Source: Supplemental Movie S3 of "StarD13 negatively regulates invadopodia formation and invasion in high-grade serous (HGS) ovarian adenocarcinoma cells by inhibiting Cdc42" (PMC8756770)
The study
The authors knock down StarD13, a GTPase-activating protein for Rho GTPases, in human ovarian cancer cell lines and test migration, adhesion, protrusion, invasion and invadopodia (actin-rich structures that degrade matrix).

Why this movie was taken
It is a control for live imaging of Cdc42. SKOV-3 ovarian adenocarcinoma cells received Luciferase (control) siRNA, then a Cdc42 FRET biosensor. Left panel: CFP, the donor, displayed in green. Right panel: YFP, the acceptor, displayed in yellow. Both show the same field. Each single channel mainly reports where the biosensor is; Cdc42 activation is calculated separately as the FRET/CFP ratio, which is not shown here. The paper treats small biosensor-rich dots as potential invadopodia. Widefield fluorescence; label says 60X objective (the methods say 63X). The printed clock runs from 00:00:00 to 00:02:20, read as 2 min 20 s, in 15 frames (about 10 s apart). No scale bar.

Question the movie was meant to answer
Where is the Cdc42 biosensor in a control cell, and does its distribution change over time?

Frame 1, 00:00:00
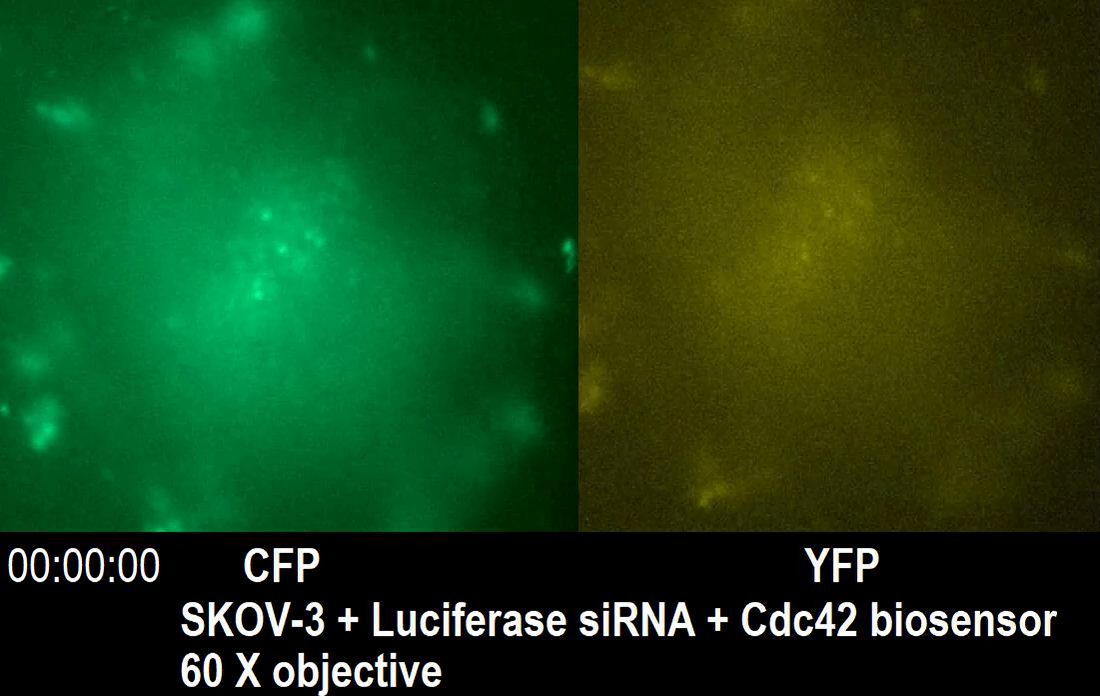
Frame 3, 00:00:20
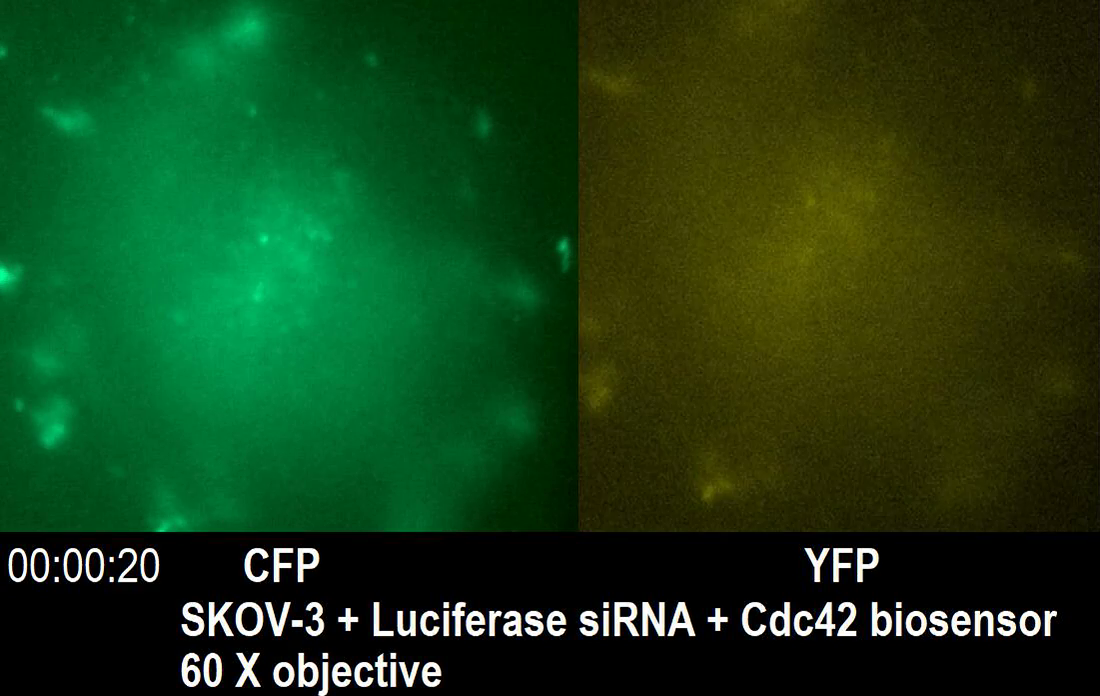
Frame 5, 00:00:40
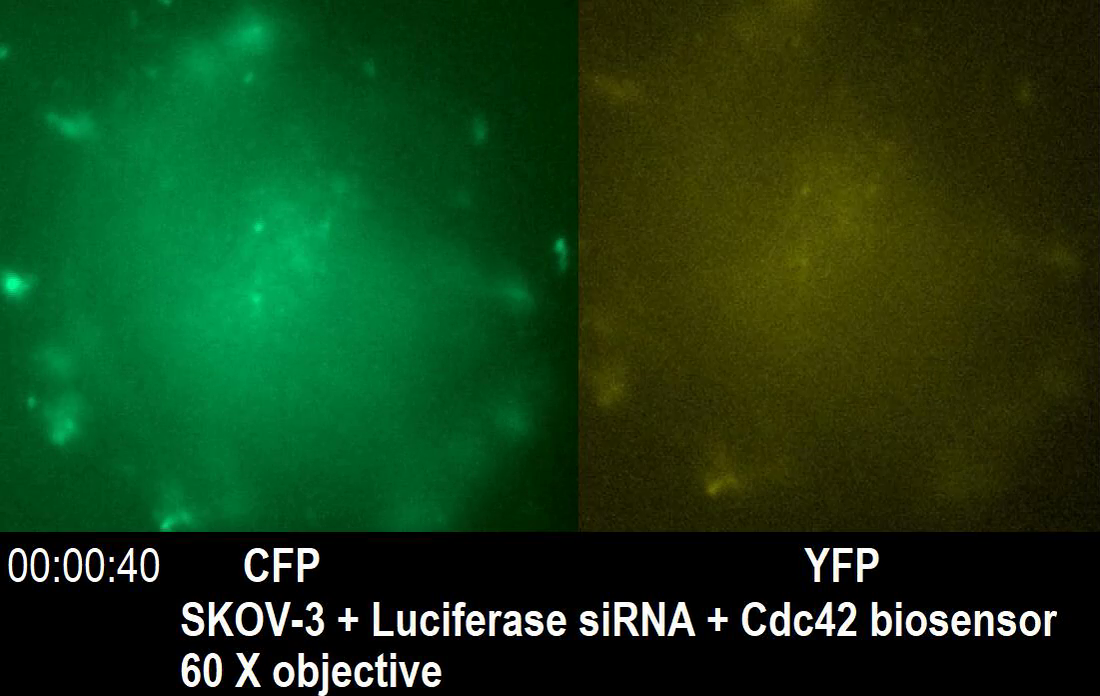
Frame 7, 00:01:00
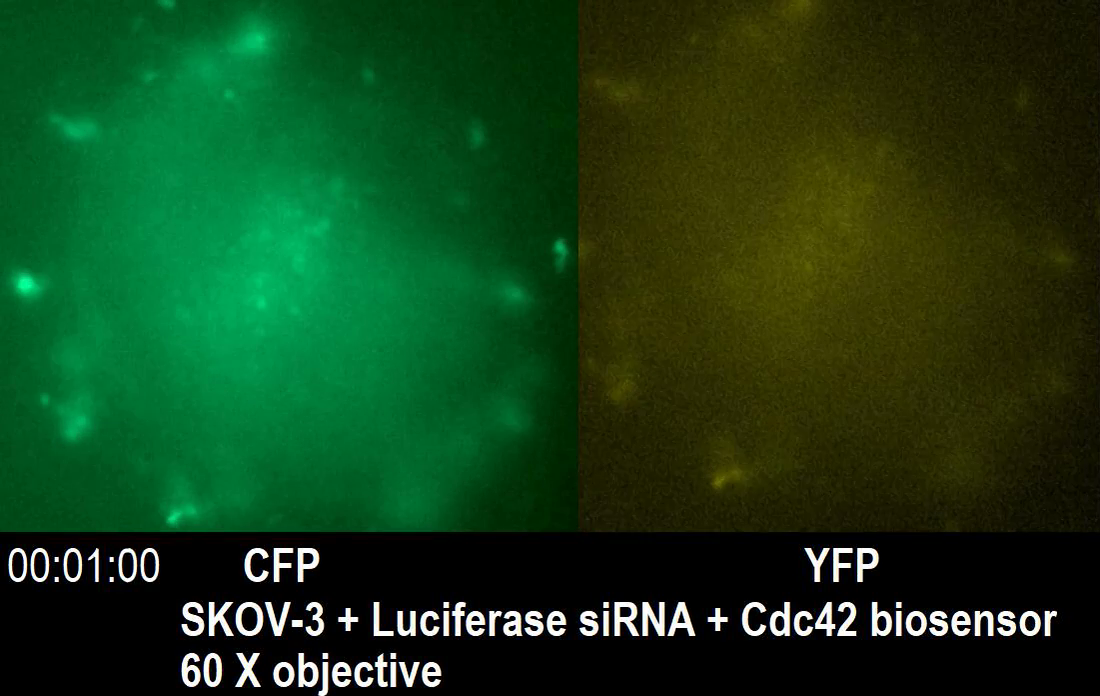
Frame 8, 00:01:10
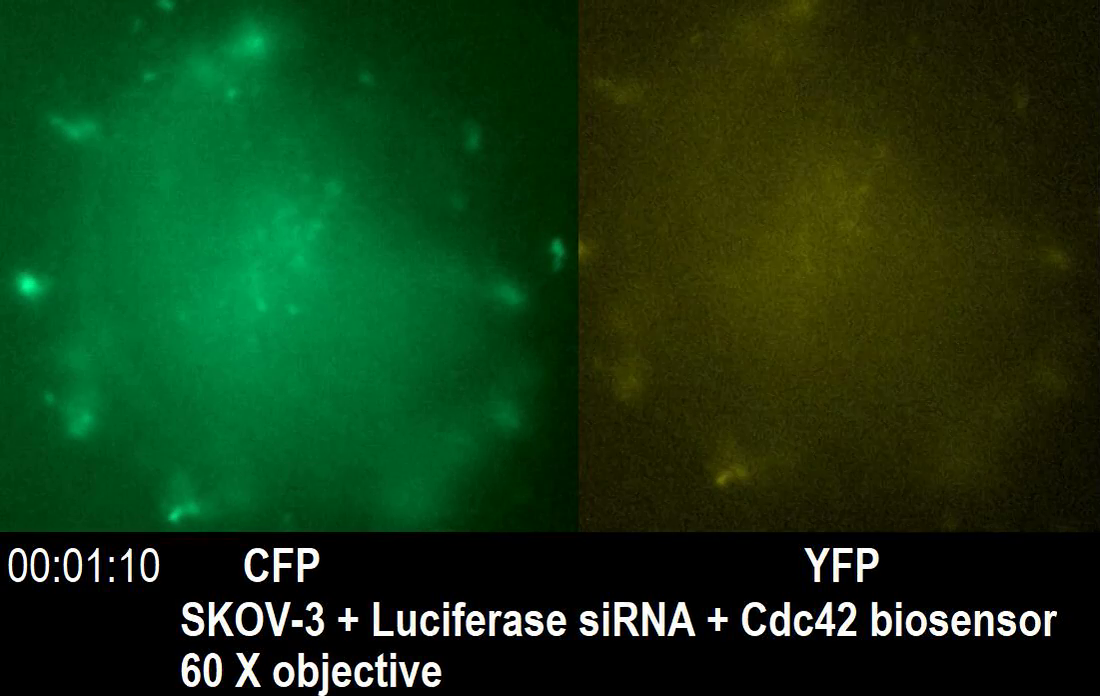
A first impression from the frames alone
Near-coordinated shrinkage of the whole patch array, fast at first, then a stop and slight give-back. Seen: patches on all sides move inward from the first frame. Displacement falls toward the middle and reverses sign across it, so much of the motion resembles one shared contraction of roughly a tenth plus a small drift. Individual patches depart from it: the lower-left one travels far more than the upper-left one. Movement stops near 90-100 s, then eases slightly outward. Known: actomyosin can contract a spread cell within minutes, and violet-blue excitation can stress cells. Inference: the earlier emphasis on unequal neighbours may hide a cell-wide contraction, possibly triggered when imaging light began. A nearly affine pattern also suits patches mechanically coupled to one cortex or to a deforming substrate. If light causes it, the Cdc42 control baseline is not a resting cell.

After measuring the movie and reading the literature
One control cell shrinks about 11% during imaging
In the movie meant to show an undisturbed control cancer cell, bright patches around that one cell are drawn inward together by about a tenth in 100 seconds and then nearly all stop; three other cells filmed in the same study do not do this, and the cause was not tested.

The tests that would name a cause are missing: fixed beads, varied light and myosin inhibition. What follows is a measured motion in one cell of four, with its trigger and motor untested.

A control cell in a sensor movie is meant to be a baseline. This one moves. All 13 tracked peripheral patches go towards the cell centre. A shared scale falls to 0.886 at 100 s (95% 0.862-0.917). YFP gives the same value as CFP, and the diffuse body fits about 0.89, though loosely. The motion is therefore not confined to one channel or one spot.

The first description needs correcting. Shrinkage is not fast at first: it runs at 1.1-1.5% per 10 s for 80 s, then stops by about 100 s. The give-back, 0.883 to 0.890, is within error and comes mostly from two left patches; the right-edge patch keeps moving inward after the rest stop. The contraction is far from uniform: left patches travel 49-61 px against 15-28 px on the right, and without the left ones the scale is 0.917. The drift term is unreliable, since YFP steps about 6 px against CFP between frames 9 and 10.

The best reading is a real, uneven retraction of this cell. Unequal axes argue against magnification. Actomyosin is a reasonable inference only.

Light as trigger is weak. Of three other fluorescence-imaged cells none contracts: S5 reaches 1.03, and the two S7 cells stay at 0.998-1.003 by DIC. These comparisons have limits. S5 is StarD13-depleted and its patches wander; the S7 cells carry a RhoA sensor, DIC points may lie off the cell, and the depleted cell's fading CFP gives 0.980. There is no other Cdc42-sensor control, so neither light nor StarD13 can be judged firmly. The nearest paper opened reports mainly light-induced relaxation of fibroblasts, the opposite sign, at longer wavelength (PMC4686977).

The passages and figures read do not report the retraction. Fig. 7E shows stills of this cell and a small inset; the text uses S3-S6 for dots. S4, apparently the same cell, loses 9.5% of mask area by 70 s, less than the patches imply, and its left edge stays fixed while left patches move. Some figures remain unopened, as listed.

The practical point is modest: in this one control movie, dots were followed while the cell was moving, so a dot lost near 1 min could have moved or defocused. I did not test that.

Decisive test: fixed beads and a transmitted-light period before varied excitation, in many control cells.

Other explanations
Shares below add to 100%.
1) Spontaneous retraction, or disturbance by handling, temperature or medium before recording (about 55%). FOR: 1 of 4 cells; already at full speed in the first interval; self-limiting. AGAINST: nothing direct, and nothing direct for it.
2) Excitation light triggers contraction, so this control is not at rest (about 15%). FOR: CFP excitation is about 430 nm; blue light raises peroxide within 5 min in other cells. AGAINST: 0 of 3 other illuminated cells contract, two of them with a different sensor; no onset transient; Knoll 2015 finds mainly relaxation, in fibroblasts at 540-585 nm. Light dose is not given in the passages read.
3) Adhesion loss on the left plus a smaller pull elsewhere (about 20%; also a cell retraction). FOR: left patches go 2-4 times further and two give back most. AGAINST: 0.917 remains without them.
4) Deforming substrate (about 5%). No fixed fiducials; live substrate not given in the passages read.
5) Focus, zoom, display or codec artefact (about 5%). FOR: brightness and channel offset jump between frames 9 and 10. AGAINST: motion occurs before that jump, is uneven, and both channels agree.

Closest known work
NEAREST OPENED: PMC4686977 (Knoll 2015). Widefield fluorescence light changes fibroblast contractility within seconds, before shape changes at 15-30 min. Same: minute-scale mechanical change during ordinary imaging. Differs: mainly RELAXATION, 540-585 nm, gel-bead displacement. Left as new here: only one SKOV-3 control cell moving the other way, without a tested link to light.
Other opened, passages only: PMC5477492, optogenetic RhoA pulls stress-fibre puncta in and flow reverses when activation ends; deliberate, local, over 15 min. PMC8718804, blue light produces peroxide and alters PC3 motility over hours. PMC10620154, light prolongs mitosis. PMC7487901, same StarD13/Cdc42 theme with these sensors in A549; no such contraction in passages read.
Abstracts only: PMC11378911, excitable Rho and myosin in retractions, the nearest ordinary explanation; PMC5309899 and PMC9989885, optogenetic contractility; PMC4010534, a Cdc42 sensor paper. Six searches found no paper on this exact event; that is a limited search.

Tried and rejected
Uniform zoom or pure drift: rejected, motion is uneven and both channels agree. Left cluster alone faking the scale: rejected, 0.917 without it. 'Fast at first': rejected. First haze fit discarded because its translation never left zero; refitted. Rising S4 ratio as evidence that contraction activates Cdc42: not accepted; by eye the RhoA ratio also rises in the S7 control cell, which does not contract, and the Cdc42 ratio falls in S6. S4 mask as a faithful outline: not accepted. StarD13 CFP in S7 at 0.980: counts mildly against 'no contraction', but the same cell's DIC gives 1.000 and its CFP fades from 86.6 to 51.3. Significant outward recoil: not supported as an array-wide event. No micrometres given, because the movie has no scale bar.

